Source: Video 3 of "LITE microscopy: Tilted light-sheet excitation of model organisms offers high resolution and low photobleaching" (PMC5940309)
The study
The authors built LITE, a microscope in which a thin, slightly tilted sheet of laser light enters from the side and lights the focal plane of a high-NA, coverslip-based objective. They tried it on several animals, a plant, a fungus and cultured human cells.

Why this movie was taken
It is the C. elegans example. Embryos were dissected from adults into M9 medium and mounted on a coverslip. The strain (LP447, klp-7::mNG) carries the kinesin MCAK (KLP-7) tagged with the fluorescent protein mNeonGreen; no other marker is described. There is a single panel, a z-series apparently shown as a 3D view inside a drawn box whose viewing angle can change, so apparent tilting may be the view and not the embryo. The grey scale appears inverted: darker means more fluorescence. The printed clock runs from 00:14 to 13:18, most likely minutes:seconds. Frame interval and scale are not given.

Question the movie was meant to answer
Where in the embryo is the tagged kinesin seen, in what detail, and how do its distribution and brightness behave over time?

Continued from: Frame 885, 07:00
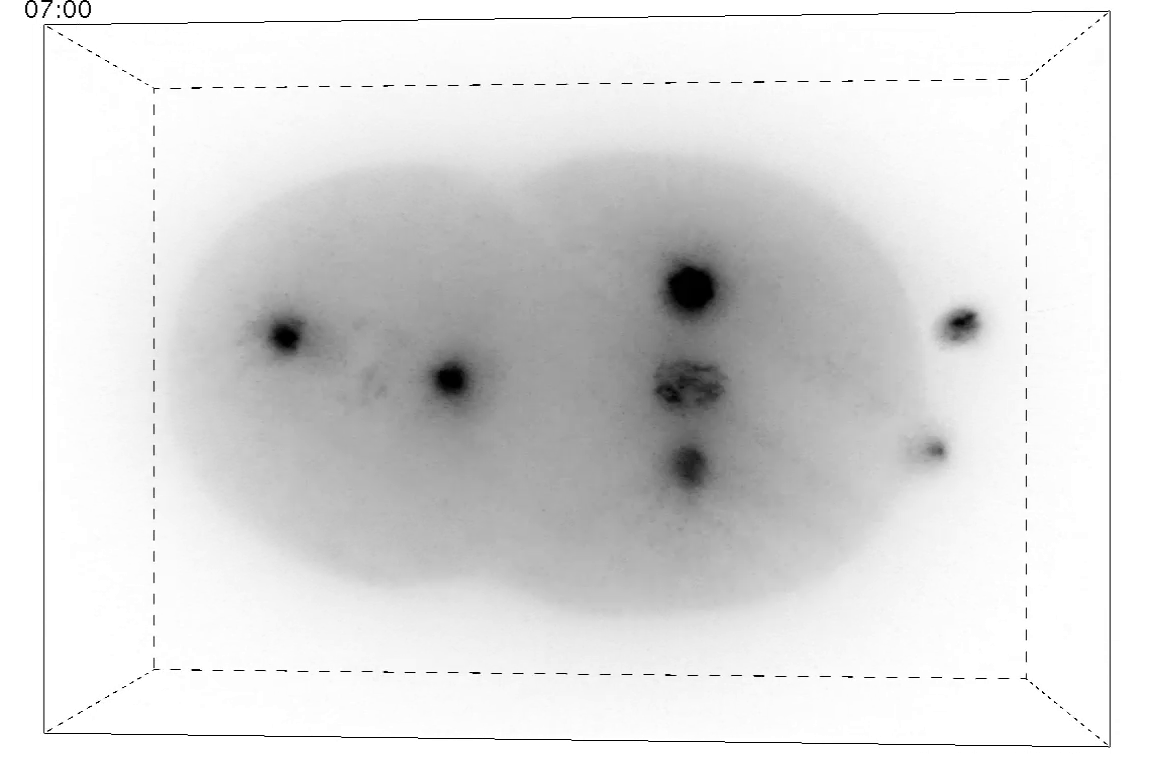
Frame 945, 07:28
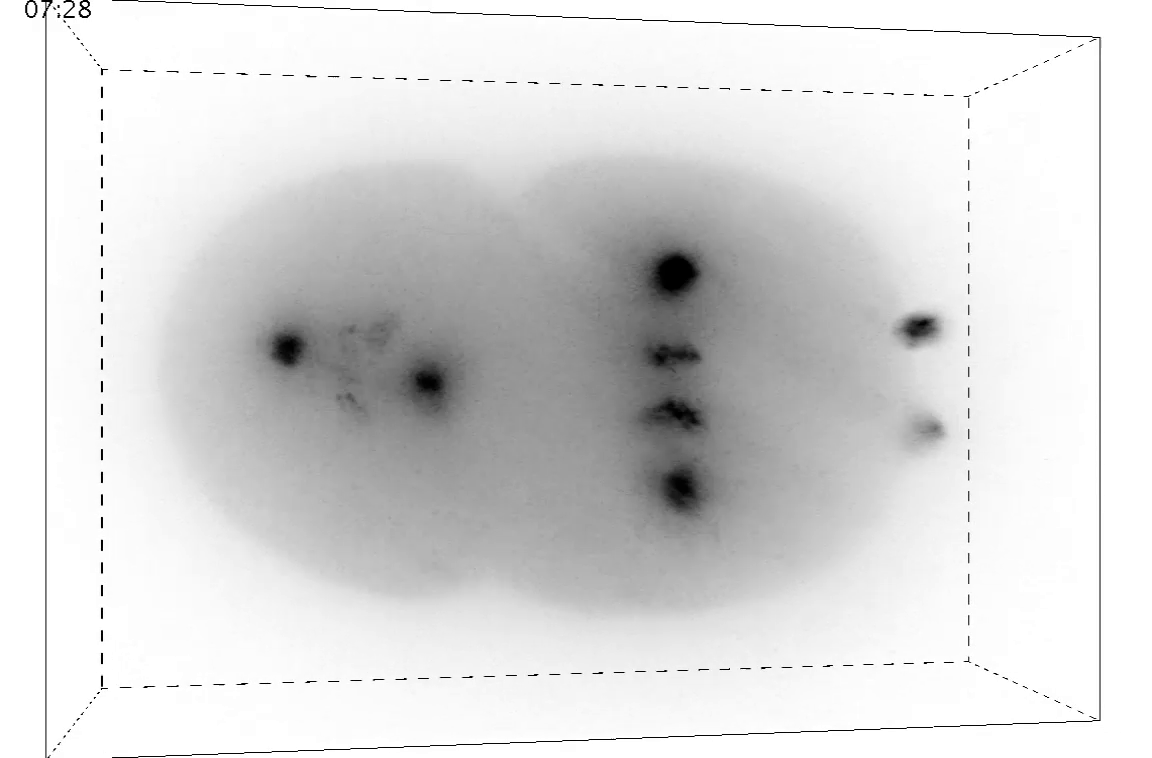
AB has entered anaphase. The single KLP-7 band of 07:00 is two parallel sets by 07:14, one facing each pole, and the gap between them widens further by 07:28. The band thus split within one 14-second step, as expected when separase cuts cohesin and the sister chromatids part. KLP-7 stays on both sets. This favours my earlier suggestion that the opposed rows were sister kinetochores.

The poles also move apart at both steps, while each set stays about as far from its pole between 07:14 and 07:28. The later separation is therefore mostly spindle elongation (anaphase B), the main segregation mode in other early worm divisions. The view turns about an axis nearly parallel to this spindle, so it cannot easily mimic this. The sets darken, then thin, but the polar bodies vary similarly, so KLP-7 loss is unproven. No AB furrow is evident.

P1's clusters become clearer but remain scattered on either side of the spindle axis, supporting prometaphase before alignment.

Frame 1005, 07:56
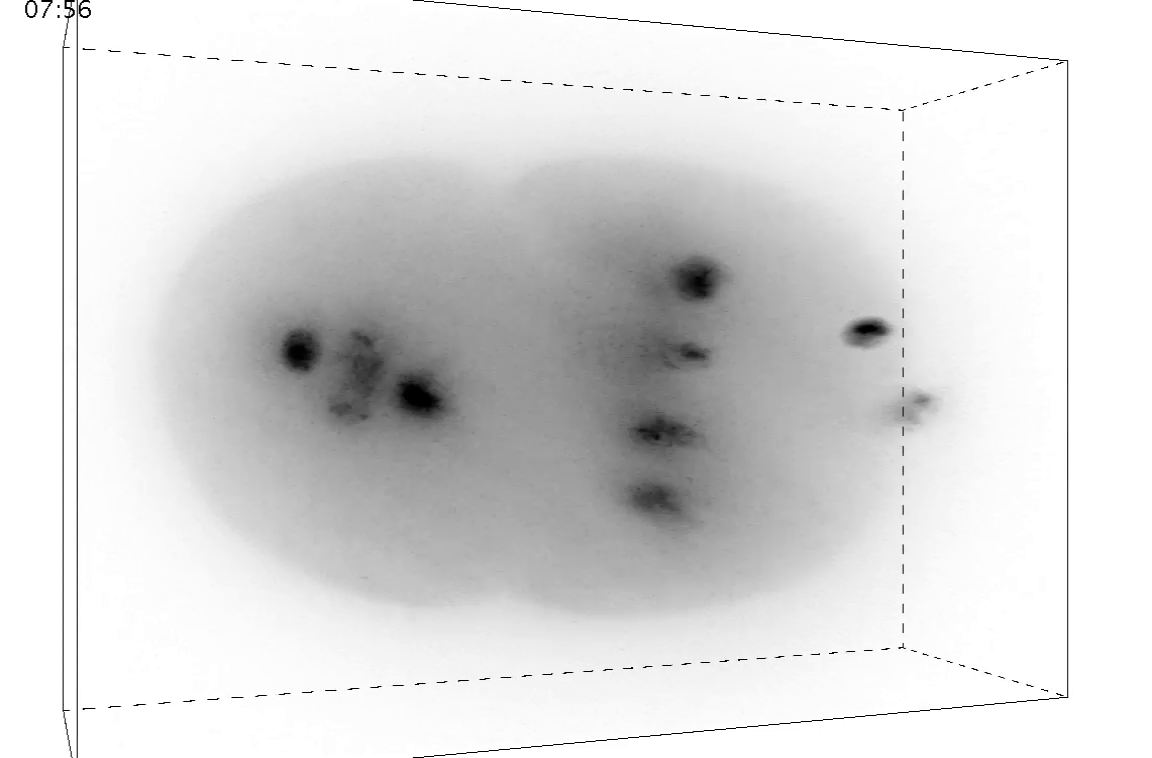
AB is progressing through anaphase, but its chromosome sets now separate by nearing the poles. The gap between the two KLP-7-marked sets widens by about a third between 07:28 and 07:56, while the distance between the poles no longer grows; each set closes on its pole by roughly a tenth to a fifth. This qualifies my emphasis on anaphase B and looks like anaphase A, although poles broadening toward the chromosomes could add to it. In other work on worm embryos KLP-7 itself drives such poleward movement, and its share of segregation grows from the zygote through successive divisions (PMC12621997). The spindle looks more tilted from 07:42. Its poles lie at different depths, so the turning view produces most of that slant; a true skew placing one daughter anterior is not shown.

KLP-7 fades from AB's sets and both poles, which turn diffuse as if centrosomes were disassembling. P1's signal strengthens meanwhile, so global dimming is unlikely; uneven sampling remains possible. No AB furrow is visible.

P1's scattered clusters gather into a beaded band between intensifying centrosomes by 07:56, probably congression, about two minutes behind AB's equivalent stage.

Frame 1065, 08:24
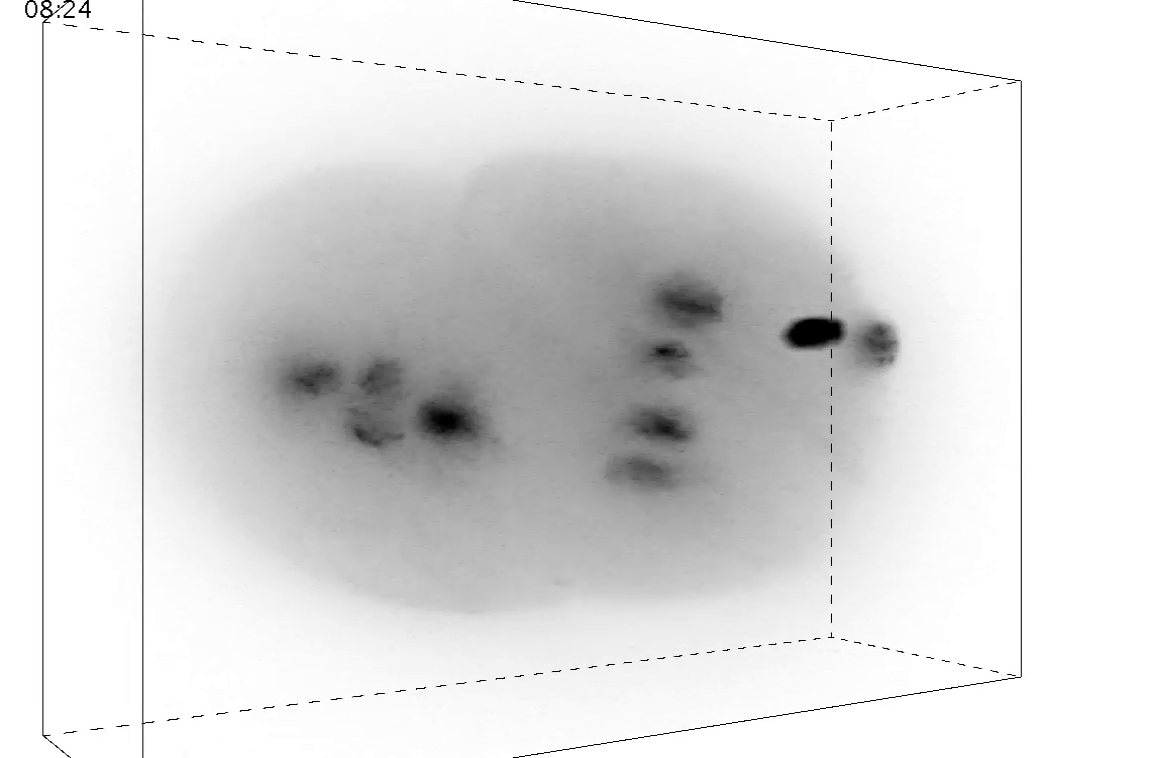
AB is in late anaphase and its spindle is swinging out of the view plane while it lengthens. The gap between the two KLP-7-marked sets holds steady while the poles draw in toward them at both 08:10 and 08:24. The view turns about an axis roughly parallel to the spindle, so it should not cause this. Parallax shows one pole sinking deep and the other rising: the spindle's inclination in depth goes from roughly 25 degrees at 07:56 to 55 at 08:24, and its true length grows by more than a quarter. The apparent approach of the poles is thus mostly foreshortening. Further kinetochore-fibre shortening is not shown; elongation (anaphase B) with sets keeping their distance from the poles would fit. The poles also become wider and more diffuse.

AB's surface is moving inside the eggshell: the inner polar body shifts by over a tenth of an embryo length while the outer one stays put. In other work the dividing AB cell rotates within the shell during anaphase as its cytokinetic ring forms (PMC11194556). No AB furrow is evident.

P1 is probably near metaphase. Its KLP-7 resolves into patches around a paler centre, lying across the spindle axis like AB's rosette, without separating toward the poles. Abrupt swings in individual foci and the polar bodies prevent firm claims about KLP-7 loss.

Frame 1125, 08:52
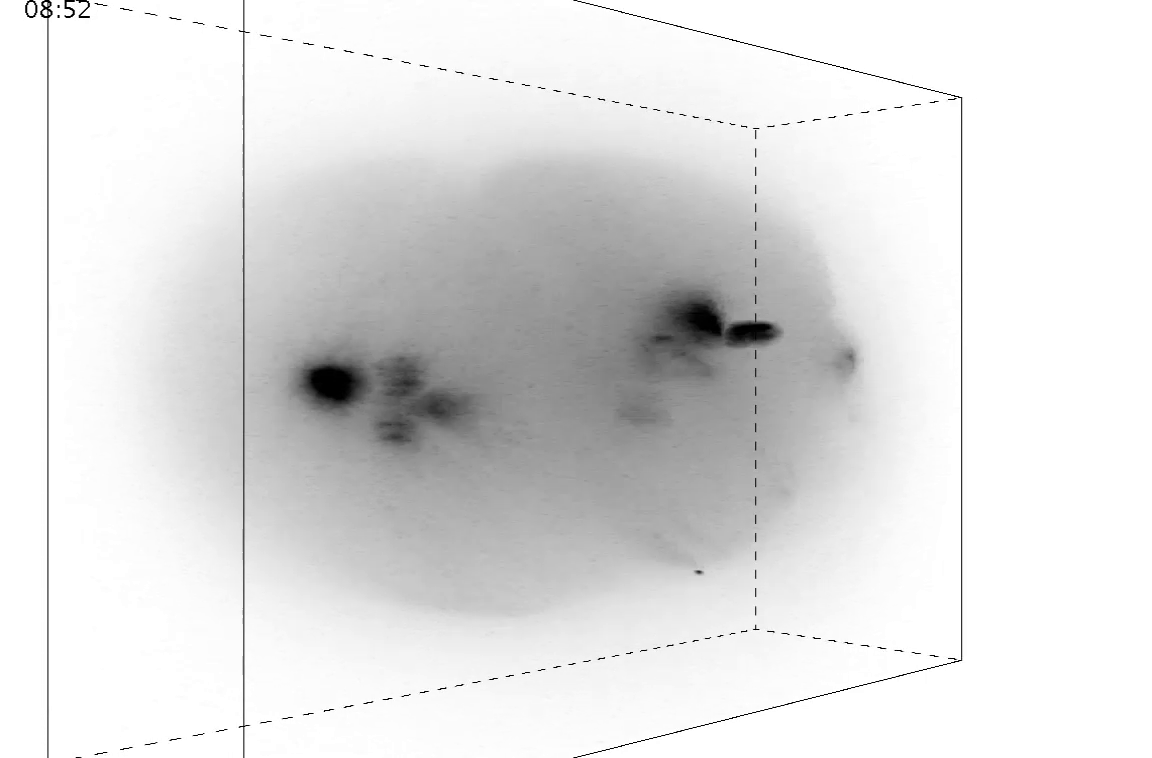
P1 is probably holding in metaphase while AB tilts through late anaphase. P1's KLP-7 stays in two patches flanking a paler centre, with no split toward the poles at 08:38 or 08:52. About a minute after the rosette formed, this fits chromosomes awaiting checkpoint release. P1's poles look closer, but the view foreshortens that axis.

AB's poles draw together again, and now the gap between its chromosome sets shrinks too. Sister chromatids do not rejoin, and the view's turn should not shorten this spindle, so this strengthens the case that the spindle is swinging in depth. The upper set lies as curved KLP-7 lines just beneath its pole; by 08:52 the lower pole is no longer distinct from the remaining faint patch.

KLP-7 becomes intense at AB's upper pole and P1's posterior pole while their partners fade. Such one-sided swaps suggest depth sampling more than recruitment. Faint folds on AB's anterior-lower surface at 08:52 may be cortical contraction, but no furrow is clear.

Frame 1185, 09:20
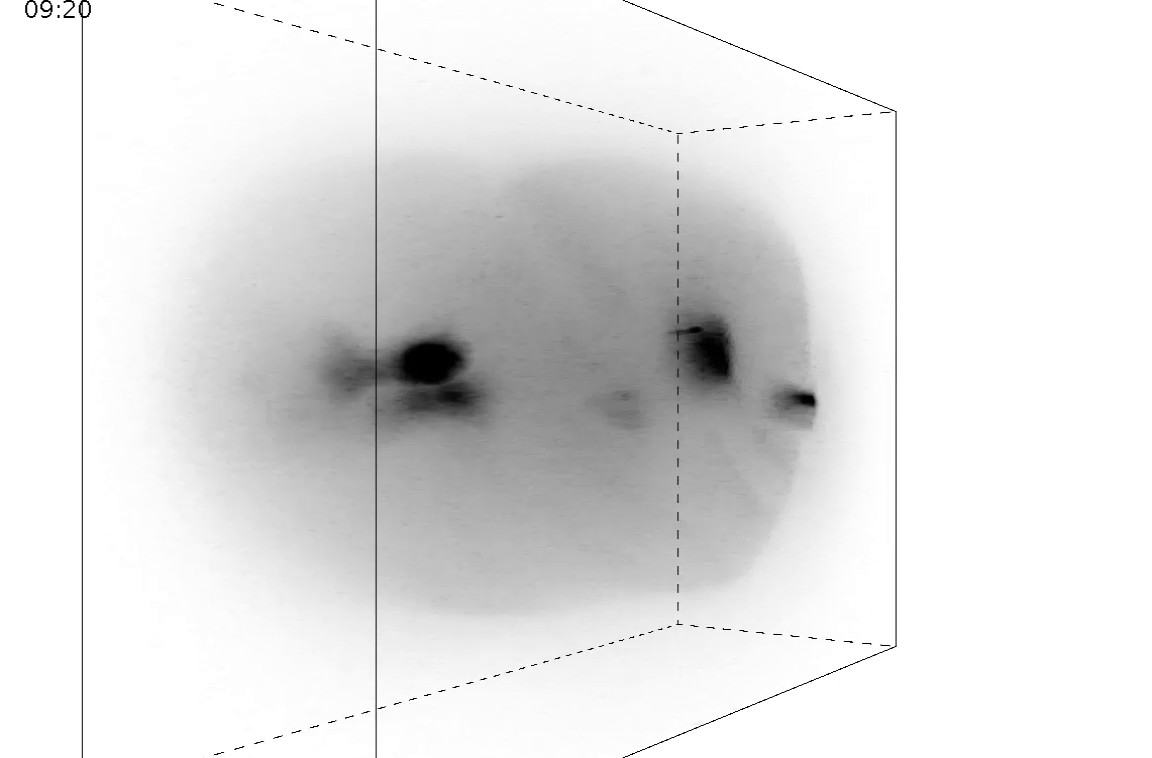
P1's spindle has probably passed the metaphase–anaphase transition, because it lengthens abruptly although its chromosomes cannot yet be seen to part. At 09:06 both centrosomes carry intense KLP-7, with two beaded patches still on one plate between them. At 09:20 the layout changes. Parallax identifies the compact intense body as the posterior pole, now deeper, with the pale patch beside it at a similar place along the axis, and the smeared band below as the anterior pole. The distance between the poles along the embryo, steady since 07:28, has grown by about a quarter. The timing fits: AB split about two minutes after its clusters became clear, and P1's were clear at 07:00. Since the spindle is seen increasingly end-on, overlap still hides the chromosomes.

AB is probably approaching telophase. The curved chromosome lines below its upper pole merge into one compact mass, perhaps by decondensation or overlap. This mass now lies against the deep face of the imaged volume, so part of it may be missed. The lower set stays a faint patch without a distinct pole.

AB's anterior folds smooth out, weakening my cortical-contraction suggestion. Faint oblique streaks there could be shadows or membrane, so a furrow remains unproven.

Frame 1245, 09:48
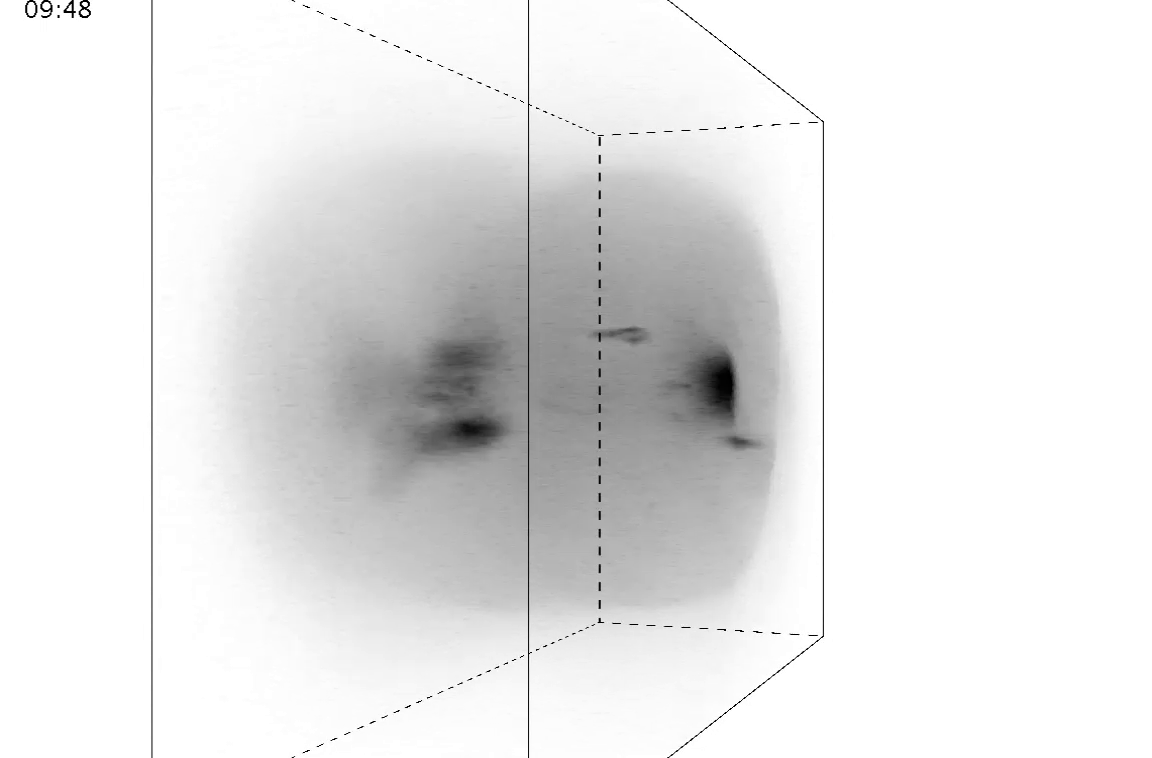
P1 is probably in early anaphase, and its spindle has begun to rock. At 09:34 the two intense KLP-7 bodies are the poles, the posterior one high and the anterior one low. By 09:48 they have changed places: the body moving fast as the view turns, hence the posterior pole, is now the lower one, a jump of about a tenth of an embryo length within one 14-second step. A turn about an axis crossing the embryo should not create this sideways motion. In zygotes, cortical dynein pulling on astral microtubules rocks the spindle in the same way during anaphase (PMC13340844), so similar pulling is the likely cause. The spindle is also longer than at metaphase. At 09:34 a thin KLP-7 line lies much closer to the posterior pole than to the anterior one, possibly the posterior sister set; its partner is not resolved.

By 09:48 both bodies dim, the upper into stacked short streaks that could be chromosome lines or depth-sampling layers. AB's remaining mass darkens meanwhile, so the fade is not global, but sampling could contribute.

In AB, the lower set disappears while the upper mass and the inner polar body step sideways relative to the outer one, supporting reorientation inside the eggshell. No furrow is visible.

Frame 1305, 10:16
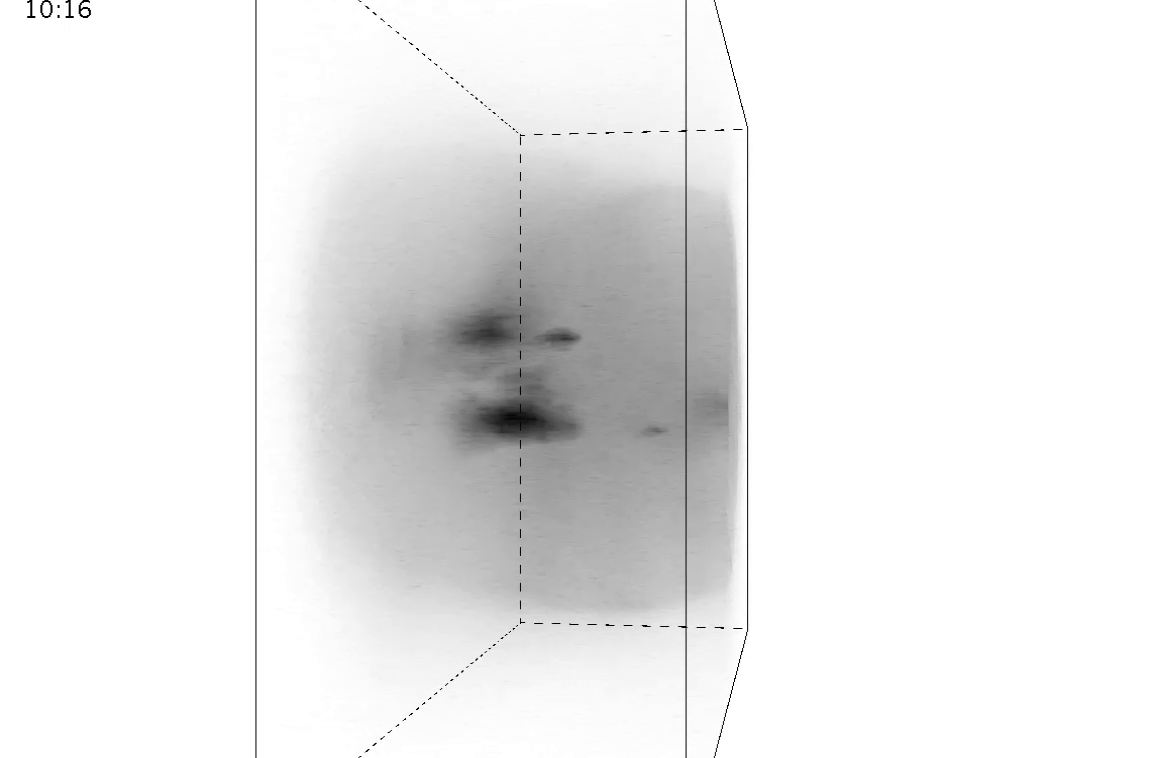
P1's spindle rocks strongly from side to side, as expected of anaphase under cortical pulling. At 10:02 two intense KLP-7 bodies flank a weaker central patch, and the posterior pole is the upper one. By 10:16 it is the lower, stronger one, while the anterior pole has gone up. The posterior pole thus moves by about an eighth of an embryo length at each new volume, reversing each time; the outer polar body does not, so the whole embryo is not swinging. Volumes 14 seconds apart are too sparse to give the true period. The spindle keeps its anaphase length meanwhile. The short line beside the upper body is the outer polar body seen through the embryo, not a chromosome.

The central patch lies nearer the posterior pole than the anterior one, which suits a posterior sister set rather than a plate midway, but the line of sight runs along the spindle and the second set is not resolved.

AB's remaining mass fades sharply at 10:02 and almost disappears by 10:16, while P1 stays bright. KLP-7 dispersal in telophase would fit, but the mass ends at a flat cut, so it may simply be leaving the imaged volume. No furrow is visible.

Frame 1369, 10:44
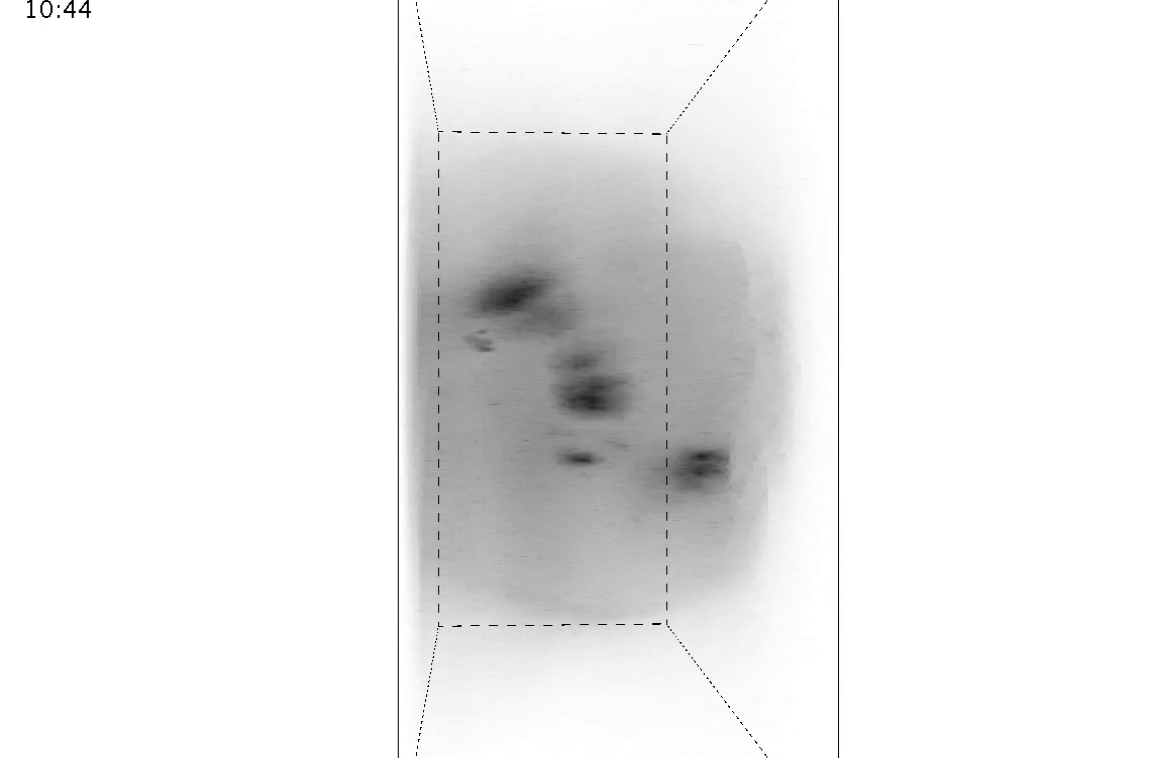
P1 is in anaphase: by 10:44 its two KLP-7 bodies lie far apart, each with a weaker patch on the side facing the other, as expected for poles trailing sister chromatid sets. Parallax places the four in order along the embryo, with the sets separated by about 40 per cent of the spindle's length. At 10:30 the group looks compact because the spindle is seen end-on: the larger body is the posterior pole, and the stacked pair beside it lies at one level along the axis, so it is probably two parts of the posterior set. The anterior half is not clearly seen in that volume. The posterior pole still moves up at 10:30 and down at 10:44, but by much less than before, so the rocking is weakening.

The mass at the flat cut, probably the deep daughter end of AB's spindle, returns at 10:30 and is darker and two-lobed by 10:44, now a little inside the volume. Its earlier fade was therefore probably departure from the volume rather than telophase dispersal of KLP-7. A small dark focus below P1's spindle at 10:30 and 10:44 is probably the inner polar body, drawn inward and posteriorly over AB, though it was lost for one volume. No furrow is evident.

